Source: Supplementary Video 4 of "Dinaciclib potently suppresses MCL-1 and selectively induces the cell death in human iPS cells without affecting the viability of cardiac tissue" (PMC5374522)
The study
The authors test dinaciclib as a way to remove leftover undifferentiated human iPS cells from cardiac tissue made from iPS cells, and examine what the drug does to the iPS cells and to the cardiac cells.

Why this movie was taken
It follows up drug-treated tissue after transplantation. Non-purified human iPS-derived cardiac cells (cardiomyocytes and fibroblasts, about 23-25 days old) were grown as a sheet on a temperature-responsive dish, treated with 50 nM dinaciclib for 24 hrs, detached by cooling and placed on the subcutaneous tissue of a male athymic nude rat. Seven weeks later the rat was anaesthetised with 2% isoflurane and the site was filmed through a surgical microscope. A companion movie shows a DMSO-treated control sheet. This is a single macroscopic colour view with no fluorescent marker; colours are natural. No label marks the graft, and no clock or scale bar is visible; the frame interval is not given.

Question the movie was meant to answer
Seven weeks after transplantation, does the graft site show any movement of its own, and if so where and with what timing?

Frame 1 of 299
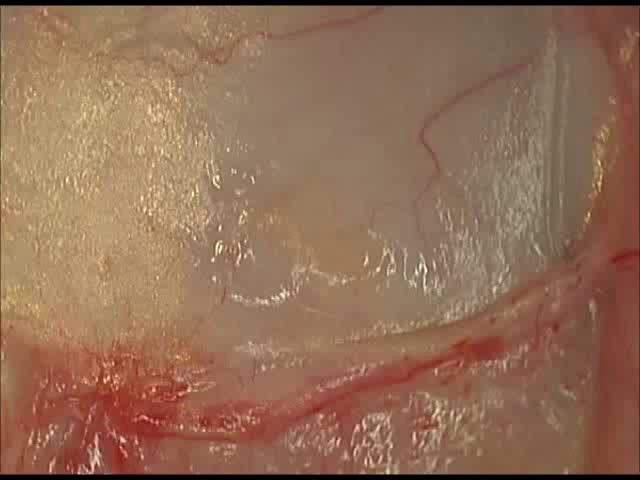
The system is a human cardiac graft living under the skin of an immune-deficient rat, which lacks the T cells that would reject it. The sheet contained cardiomyocytes and fibroblasts, plus any undifferentiated iPS cells that survived dinaciclib. CDK inhibition should hit fast-cycling stem cells harder than largely post-mitotic cardiomyocytes. Human iPS-derived cardiomyocytes typically fire spontaneously: each action potential brings in calcium, the sarcomeres shorten, and gap junctions pass the excitation on so that coupled cells twitch together. With no nerve supply or link to the rat heart, a surviving graft should keep its own rhythm, so the movie tests whether working muscle persists at seven weeks. Local, repeated twitching would have to be told apart from breathing, which shifts the whole bed, and from the rat's faster pulse.

At the start, the host bed looks moist and perfused: fine branching vessels cross a thin, translucent connective-tissue layer, and redder, blood-rich tissue lines the exposed edge. A pale, granular area at one side is probably fat or connective tissue, and a small yellowish patch lies beneath the translucent layer; either could include graft, but nothing identifies it. No obvious bulky outgrowth appears, although this view cannot exclude residual stem cells. A single frame cannot show beating.

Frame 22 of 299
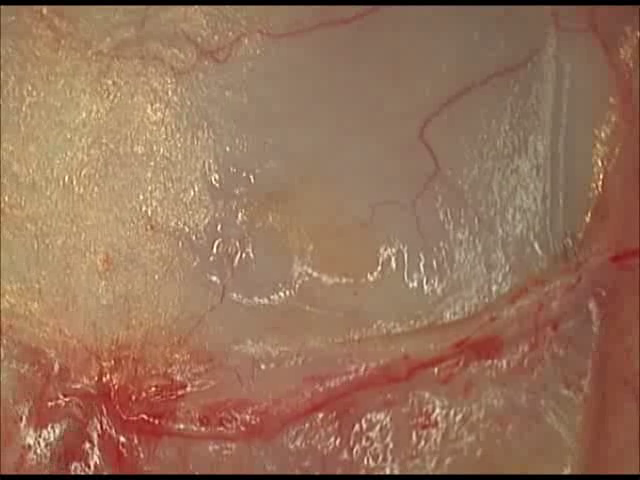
The graft tissue at the yellowish patch probably finishes a contraction first, and then the host bed moves as a whole. At the start, the bright line along the patch's lower border is broken toward the central vessels, with small glints inside it. Over about the first dozen frames these glints fade and the line becomes nearly continuous. This fits cardiomyocytes relaxing from a contraction already under way when recording began, although one closure alone could also be the wet surface settling after exposure.

From about frame 12 the branching vessels, pale tissue and blood-rich cut margin all slide together. They are furthest out near frame 17 and about two thirds of the way back by the end. A shared shift that reverses is what a breath would do as it carries the body wall. The yellowish patch rides along with it, yet its border stays closed, so this movement of the bed does not by itself open the border. With only one of each movement seen, neither rhythm is established and a link between them cannot be excluded.

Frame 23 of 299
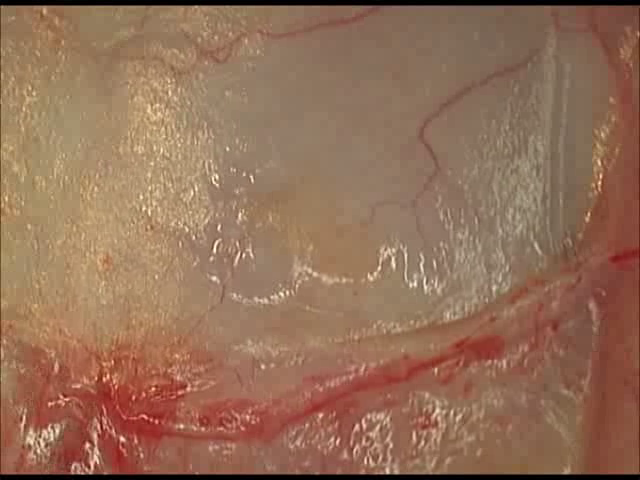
The graft and its host bed barely move over this single-frame step. The line along the lower border of the yellowish patch stays closed, and the bed, already most of the way back from its slide, advances only slightly toward rest. The pale granular tissue loses glare and fine texture in patches. Their straight, blocky edges follow no tissue boundary, and the rest of the field dims slightly at the same moment, so a change in lighting coarsened by video compression explains this better than contraction or blanching.

This says little about whether the cardiomyocytes are alive. Human iPS-derived cardiac muscle usually contracts and relaxes over a few tenths of a second, with a quiet interval before the next beat, so one still step could simply fall between beats. The small reddish spots in the pale tissue, the vessels and the border itself are the better guides while the texture is changing.

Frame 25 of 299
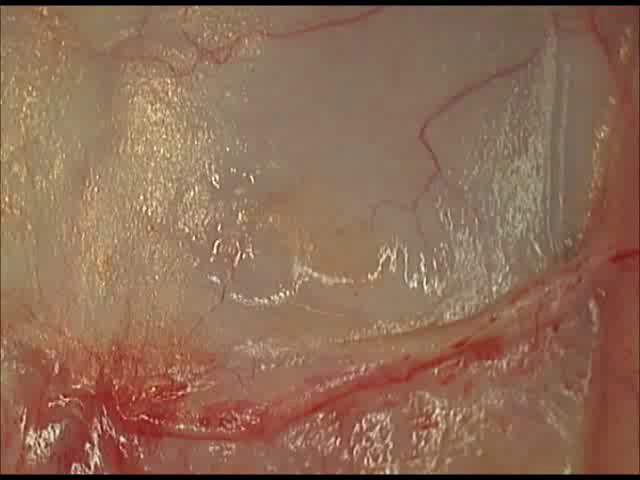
The graft makes no clear contraction here; the pale tissue beside the translucent layer changes mainly because it is lit differently. A shaded furrow and fine creases appear in it, running toward the blood-rich margin, and glare leaves its upper part and uncovers a small vessel. Every part of the view dims over the same two steps, including the translucent layer and the far cut margin. Shortening cardiomyocytes would not darken the whole field, whereas a shift of lamp, shadow or surface angle would also bring out relief that was already present.

The bed completes most of its return from the slide that peaked near frame 17, so part of the change in surface angle may be the end of that probable breath. The line along the lower border of the yellowish patch is still essentially closed, so its cardiomyocytes, if present, are probably relaxed. A graft beat would have to be brief, local and reversible. The furrow has not relaxed so far and cannot be counted as one.

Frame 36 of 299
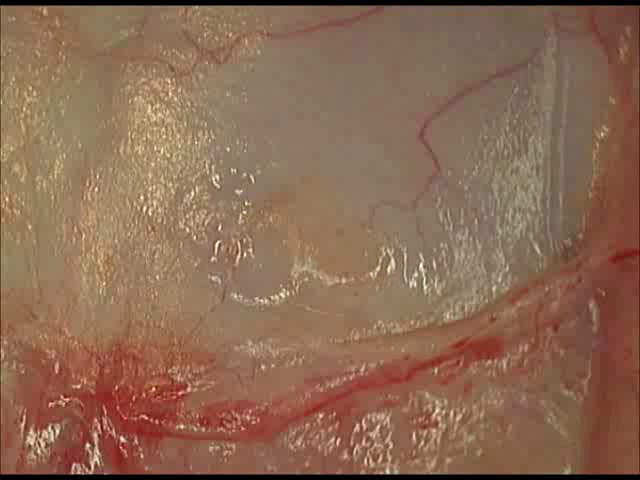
The tissue at the yellowish patch now makes a twitch that can be followed from its start. From about frame 26 the wet surface along the lower border of the patch tilts: the bright line there breaks up toward the central vessels, and small new glints appear just inside the border, strongest near frame 31. These glints then fade, and the line has regained more than half of its closed form by the end. The opening is the same as the one present when the recording began, about 27 frames earlier.

The branching vessels, blood-rich cut margin and pale tissue stay at rest throughout, so a breath shifting the whole bed does not explain this movement. Cardiomyocytes shortening and relaxing beneath the translucent layer could produce it, making the patch a better candidate for graft than the pale tissue, whose new creases do not relax.

The case is still tentative. Reflections exaggerate tiny tilts, so a pulse passed on from the host remains possible, and two openings do not make a rhythm. Further repetition at this same border would support a graft beat.

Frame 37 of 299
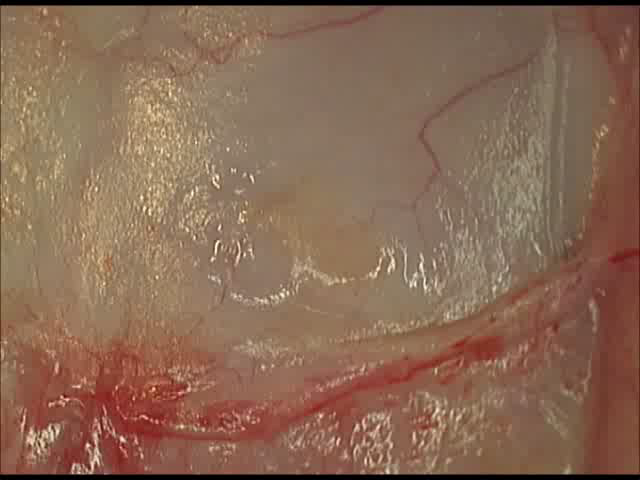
The graft tissue at the yellowish patch is in late relaxation over this single-frame step. The line along its lower border closes a little further toward its resting course, and neither the branching vessels nor the blood-rich cut margin shifts. If the opening was a twitch, the sarcomeres are probably still lengthening slightly as calcium leaves the cytoplasm. A brief pulse passed on from the host could fade in the same way, so this step favours neither source.

The finest vessel branches and the creases in the pale tissue look fainter, and the overall tint shifts slightly, but no landmark moves with them. Vessels emptying or muscle relaxing would be unlikely to soften the whole field at once, so this is image compression, which may also exaggerate the small change at the border. Rhythm remains untested until the border moves again.

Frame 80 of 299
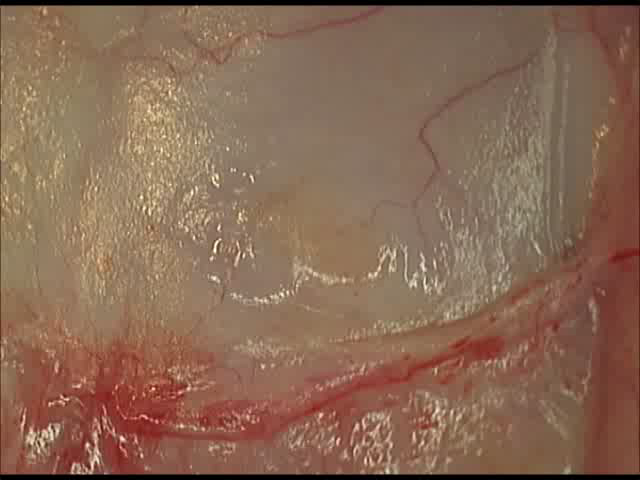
The tissue at the yellowish patch twitches again in the same place, this time overlapping a movement of the whole bed. From about frame 53 the line along the patch's lower border breaks up toward the central vessels, with small glints just inside it. The opening is greatest near frame 58, and the border is back near rest by about 68. It stays there until the line just begins to loosen again at frame 80. Such a tilt with full recovery is expected if coupled cardiomyocytes beneath the translucent layer shorten together and relax as calcium is cleared.

Beginning about three frames after the border opens, the vessels, pale tissue and cut margin slide together, reach furthest at about 61, and return. This repeats the slide that peaked near frame 17, 44 frames earlier, and fits a second breath. The border opened before the bed moved, and the previous twitch came with no slide at all, so breath and twitch are probably separate. The twitches peak 27 frames apart. More cycles are needed to show that the two timings are independent.

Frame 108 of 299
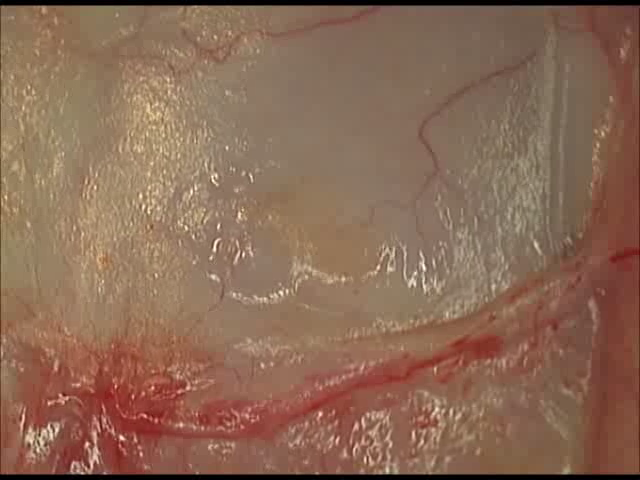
The graft tissue at the yellowish patch and the host bed now move at clearly different times. The patch's lower border opens again, greatest near frame 85 with the same curved glints, and has closed by about 96 while the vessels and cut margin stay still. From about frame 101 the whole bed then slides together and is furthest out near 105, but the border stays closed until the bed is on its way back. This separates a local twitch without a breath from a breath without a twitch.

The three complete twitches are 27 frames apart, whereas the three slides of the bed are 44 frames apart. Breathing that drove the patch would have to give it its own period, so repeated contraction of surviving cardiomyocytes, paced within the graft, is the best explanation.

Over the last two or three frames the same stretch of the line thins and opens once more, with a faint glint inside it. This is on time for the next contraction, although its relaxation has not been seen.

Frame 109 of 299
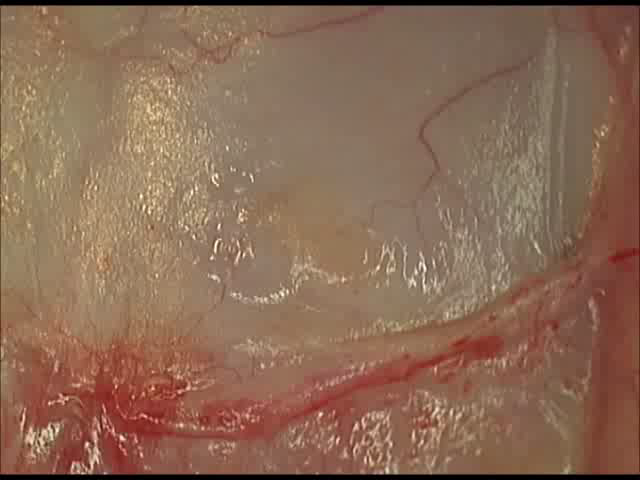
The graft tissue at the yellowish patch keeps contracting over this single-frame step. Its lower border opens further toward the central vessels: the line thins, a small upright glint inside the patch becomes distinct, and curved glints appear beside it, as in the earlier twitches. Cardiomyocytes recruited within a few frames of one another, through gap junctions, would tilt the surface this quickly.

The image is recompressed at the same moment, since the pale tissue sharpens while the finest vessel branches fade, so the exact size of this step is uncertain. New glints in the familiar places are harder to explain by compression alone.

The main vessels and the blood-rich cut margin complete a little more of their return from the slide that peaked near frame 105. The border is therefore opening while the bed is settling back, the opposite of what a shared breath would be expected to do. If this is a contraction, the border should close again within about a dozen frames.

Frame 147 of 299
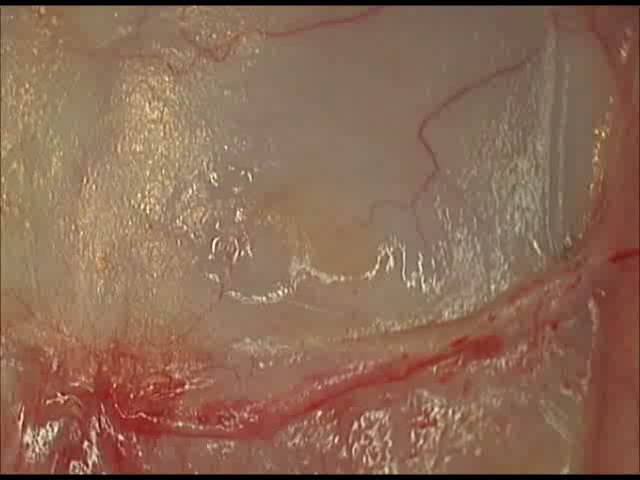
The graft tissue at the yellowish patch completes the contraction begun before frame 109 and goes through another full one. The lower border is widest open near frame 112, closes by about 121 and rests for a dozen frames. It then opens again from about 133, peaks near 138 with the same glints, and is closed or nearly so by 147. This second twitch is as large as the others, as expected if an all-or-none action potential sweeps through coupled cardiomyocytes and calcium is cleared before the next.

Both twitches occur while the bed is settled or nearly so, and they keep the spacing of about 27 frames. From about frame 144 the vessels, pale tissue and blood-rich cut margin begin to slide together, as they did near 61 and 105, and they are close to their furthest point by the end. The border is closing as this slide begins. A breath starting during relaxation of the patch again argues that the host's breathing does not drive the twitch.

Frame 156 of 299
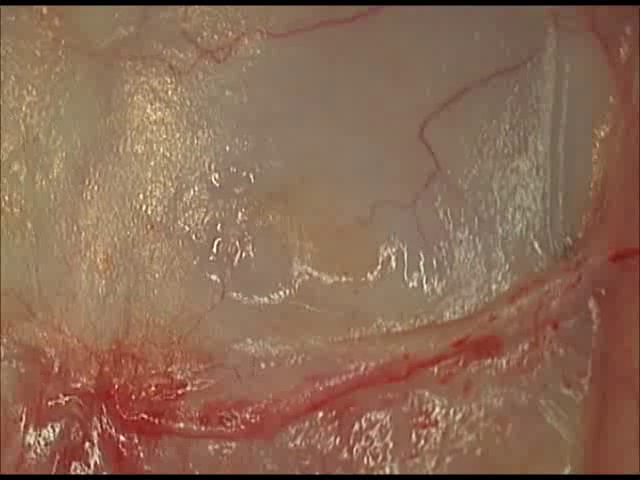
The host bed passes through a breath-like movement while the graft tissue at the yellowish patch stays at rest. The vessels, pale tissue and blood-rich cut margin slide together to their furthest point near frame 148 and have largely returned by the end. This is the fourth such slide, following those near 17, 61 and 105 at an even spacing of about 44 frames, as regular breathing under anaesthesia would give.

The patch is carried along, but the line on its lower border remains continuous toward the central vessels, where each twitch has broken it up. This stable border fits relaxed cardiomyocytes between beats: with calcium pumped back into the sarcoplasmic reticulum, the sarcomeres stay long until pacemaking cells next reach threshold. A full breath that leaves the border closed shows that the body wall's movement is not enough to produce the twitch. At a spacing of about 27 frames, the next contraction would be due soon after this interval.

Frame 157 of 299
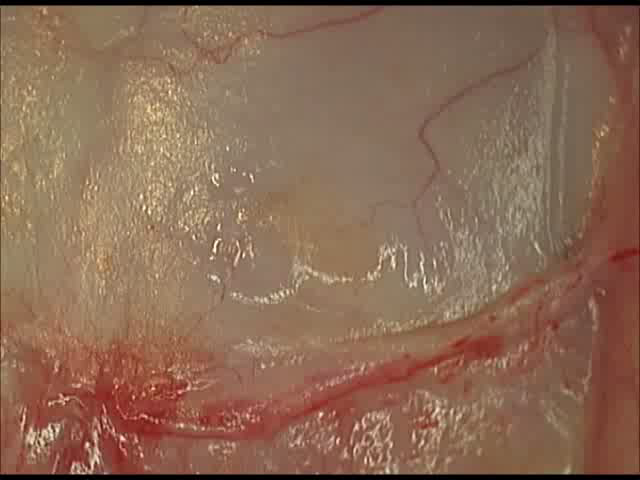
The graft tissue at the yellowish patch remains at rest over this single-frame step, with no sign that the next contraction has begun. The line along the patch's lower border keeps its course and its small existing gap. A few folds of glare at the end toward the central vessels look slightly brighter but hold their positions. A shortening muscle layer should tilt the surface and rearrange them, as the earlier twitches did.

The finest vessel branches and the texture along the blood-rich cut margin change in sharpness together, which fits recompression of the image rather than altered blood flow or muscle tone. The bed has all but settled from the slide that peaked near frame 148. The cardiomyocytes, if they drive this border, are probably still between action potentials, with the next due within several frames at a spacing of about 27. One quiet step does not test that spacing.

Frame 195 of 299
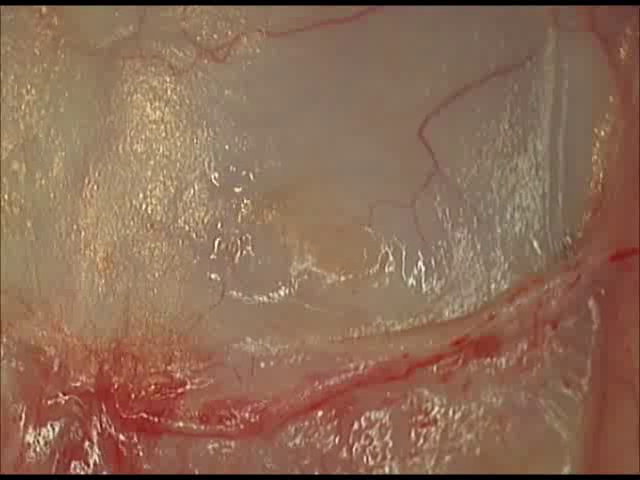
The graft tissue at the yellowish patch contracts twice, and its second contraction happens to coincide with a breath-like slide of the bed. The lower border opens from about frame 160, is widest near 166 and is close to rest by 176-178. It stays there until about 187, then opens again with the same curved glints, is greatest near 193 and has only begun to recover at the end. Opening in about six frames and slower closure fit cardiomyocytes shortening together, then relaxing as calcium is cleared.

The first contraction comes with the bed still. During the second, the vessels, pale tissue and cut margin slide together, furthest near 192. Earlier slides fell on a closed or closing border, so the two movements drift past each other: twitches every 27 frames, slides every 44. If the video runs near 30 frames per second, these are about 67 and 41 per minute. Comparable human iPS-derived sheets in nude rats beat spontaneously at about 54-58 per minute, independently of the host heart (PMC5371992). A local pacemaker in the graft is therefore more likely than a transmitted breath.

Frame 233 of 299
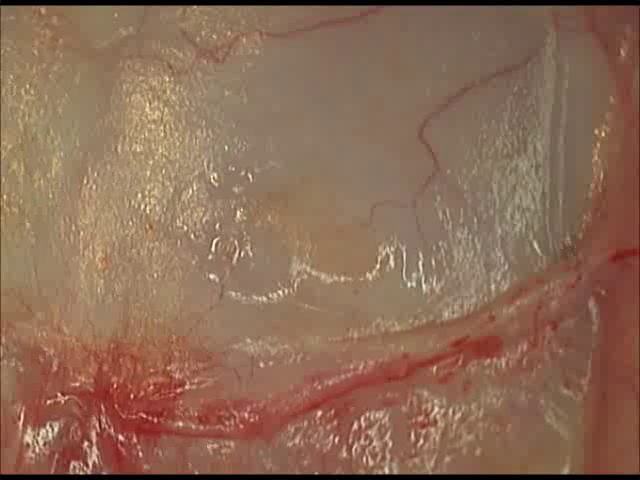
The graft tissue at the yellowish patch finishes one contraction and goes through another complete cycle. The surface along the patch's lower border, tilted open toward the central vessels at the start, is largely recovered by frame 201 and at rest by about 206-213. It opens again from 214, is widest near 220 with the same curved glints, and returns to rest by about 230. The two cycles match closely, as expected if an all-or-none action potential sweeps through coupled cardiomyocytes and each beat pulls the overlying tissue the same way. Opening takes about six frames, and recovery nearer ten.

The bed behaves differently. It finishes returning from its last slide in the first few frames, rests through the whole contraction around 220, and starts a new slide near 230, when the border has already closed. The same contraction therefore occurs with a breath-like movement near 193 and without one near 220. That favours a local muscle source, and would mean cardiomyocytes that survived dinaciclib still contract after seven weeks. No label confirms that the muscle is human.

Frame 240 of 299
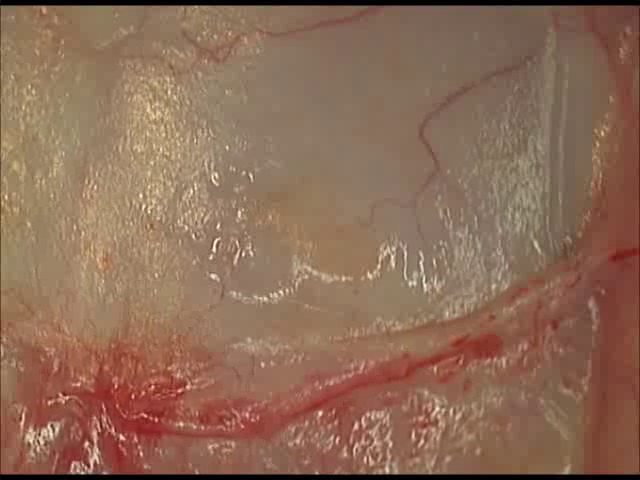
The host bed makes another breath-like slide while the graft tissue at the yellowish patch stays at rest between contractions. The vessels, the reddish spots in the pale tissue and the cut margin move together to their furthest point near frame 235 and are more than halfway back by the end, about 44 frames after the previous slide. The line along the patch's lower border is carried along but keeps its shape, including the stretch toward the central vessels that opens in each twitch. If cardiomyocytes drive it, they are probably in diastole: calcium is low, the sarcomeres are relaxed, and pacemaking cells are drifting back toward threshold. At a spacing of about 27 frames the next beat is due just after this interval.

This pause also bears on the rat's pulse. At about 30 frames per second, an anaesthetised rat's heart would usually beat every five or six frames, yet no ripple that fast crosses the border. Neither the pulse nor a breath alone therefore reproduces the twitch.

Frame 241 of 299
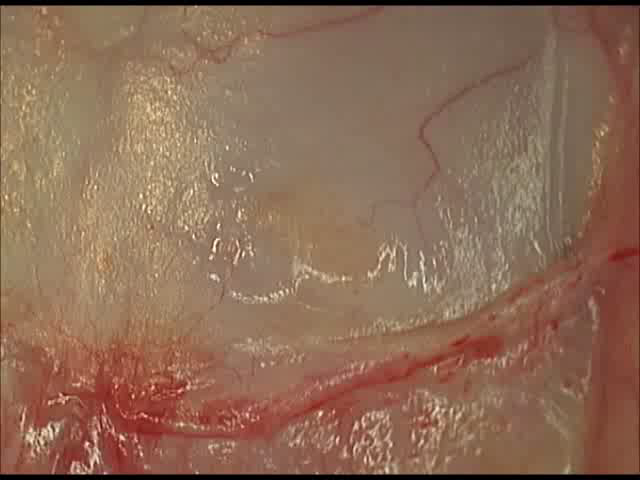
The graft tissue at the yellowish patch may just be starting its next contraction over this single-frame step. The line along the lower border is still continuous, but the end of one fold toward the central vessels lengthens and begins to curl, the first change seen at the start of earlier twitches. None of the distinct glints inside the patch has appeared yet. The onset would be on time, about 27 frames after the last one, as expected if pacemaking cells have reached threshold.

The evidence from one step is weak, because tint and texture change slightly across the whole field, which fits recompression rather than altered blood flow. The bed meanwhile settles a little further back from its breath-like slide. An opening that begins as the bed comes to rest would again separate the patch from breathing, but the border must open further before this counts as a beat.

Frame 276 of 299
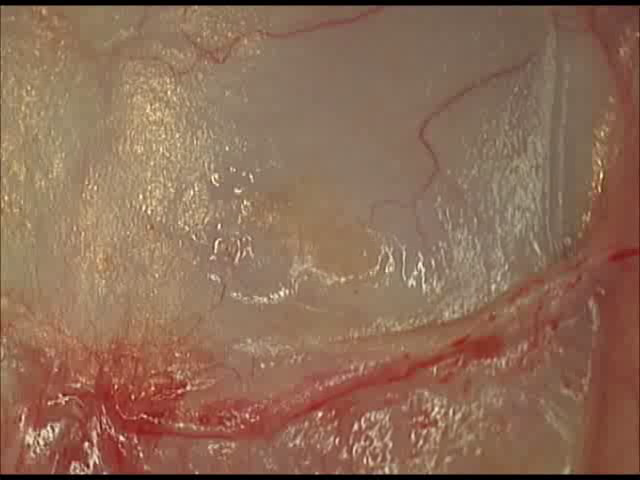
The graft tissue at the yellowish patch contracts and recovers once, then contracts again. Its lower border is widest open toward the central vessels near frame 246, with the same small glints inside, and rests from about 258 to 266. It opens again from 268, is greatest near 273 and is still more than half open at the end, consistent with cardiomyocytes shortening quickly and then slowly clearing their calcium. Both onsets fall about 27 frames after the one before, which suggests stable pacemaking.

The bed is at rest through the contraction around 246 and through the start of the next. Only from about frame 275 do the vessels, pale tissue and cut margin begin to slide together, about 44 frames after the corresponding point of the previous slide. Glare leaves the upper pale tissue and uncovers a small vessel as this happens. Here the breath-like movement begins while the patch is already relaxing, whereas near frame 193 the two coincided. Such changing order is expected of two independent rhythms.

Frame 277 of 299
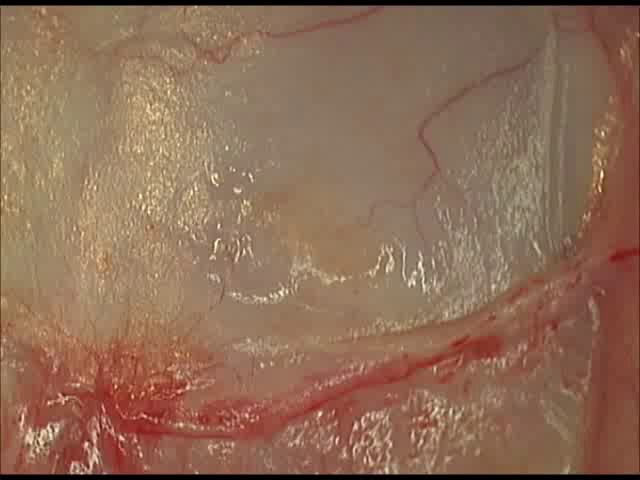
The graft tissue at the yellowish patch goes on relaxing from the contraction that began near frame 268. Over this single-frame step its lower border closes further, and a tiny glint just inside it disappears, though the line is still interrupted toward the central vessels. This could be the surface flattening as the sarcomeres lengthen. Tint and fine texture change across the whole field at the same moment, so recompression may exaggerate the step. In earlier cycles recovery took about ten frames, as calcium clearance and elastic recoil would allow.

The vessels and cut margin meanwhile move slightly further out in the breath-like slide that began a frame or two earlier. The patch is therefore closing as the bed moves away from rest, opposite to what a shared movement would do. Full closure of the border in the coming frames would complete this beat.

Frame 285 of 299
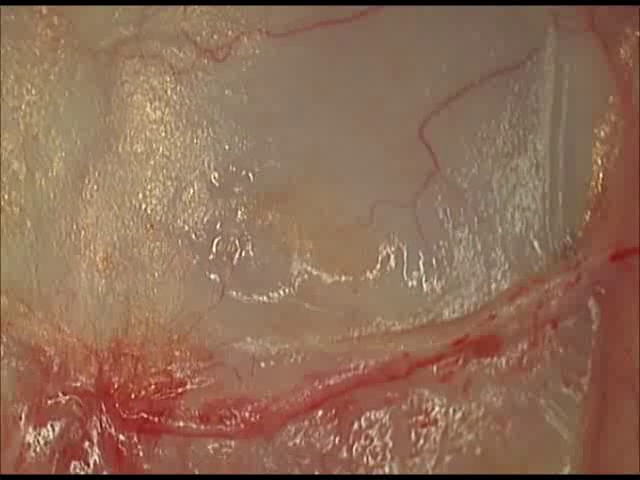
The graft tissue at the yellowish patch finishes relaxing while the host bed passes through a breath-like slide. The patch's lower border is still interrupted toward the central vessels at frame 278, rejoins from about 280, and has returned to its resting, folded shape by about 284. Recovery again takes longer than opening. That fits cardiomyocytes that shorten quickly, then lengthen as calcium is pumped away and the stretched tissue recoils.

The vessels, pale tissue and blood-rich cut margin slide together to their furthest point near frame 281 and are more than halfway back by the end. The patch is thus nearly closed when the bed is displaced most. If breathing opened the border, the border should be widest then. This agrees with the slides near 105, 148 and 235, which also peaked on a closed border, and supports a local muscle source. At about 27 frames per cycle, the next contraction would be due near frame 296.

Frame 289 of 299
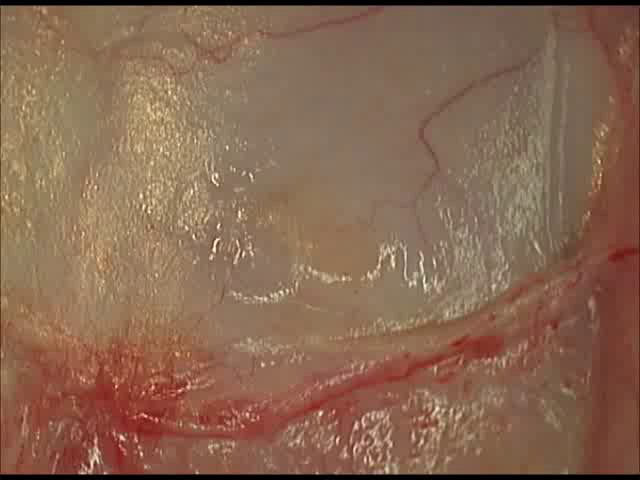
The host bed settles toward rest while the graft tissue at the yellowish patch stays quiet. The vessels, pale tissue and cut margin complete their return from the breath-like slide that peaked near frame 281. On the wet folds of the margin, below the pale tissue, glints fade sharply from one frame to the next and do not come back. The rest of the field dims at the same time, though less, much as it did near frames 23-25. A lighting or shadow change therefore explains most of this, perhaps with the folds settling at a new angle; it is not a sign of muscle contraction or reduced blood flow.

The patch's lower border keeps its folded line toward the central vessels throughout, with no curved glints inside it. Its cardiomyocytes are probably relaxed between action potentials, and at about 27 frames per cycle the next beat is still some frames away. The dimming leaves the border's shape unchanged, so such changes in light are not what makes it open.

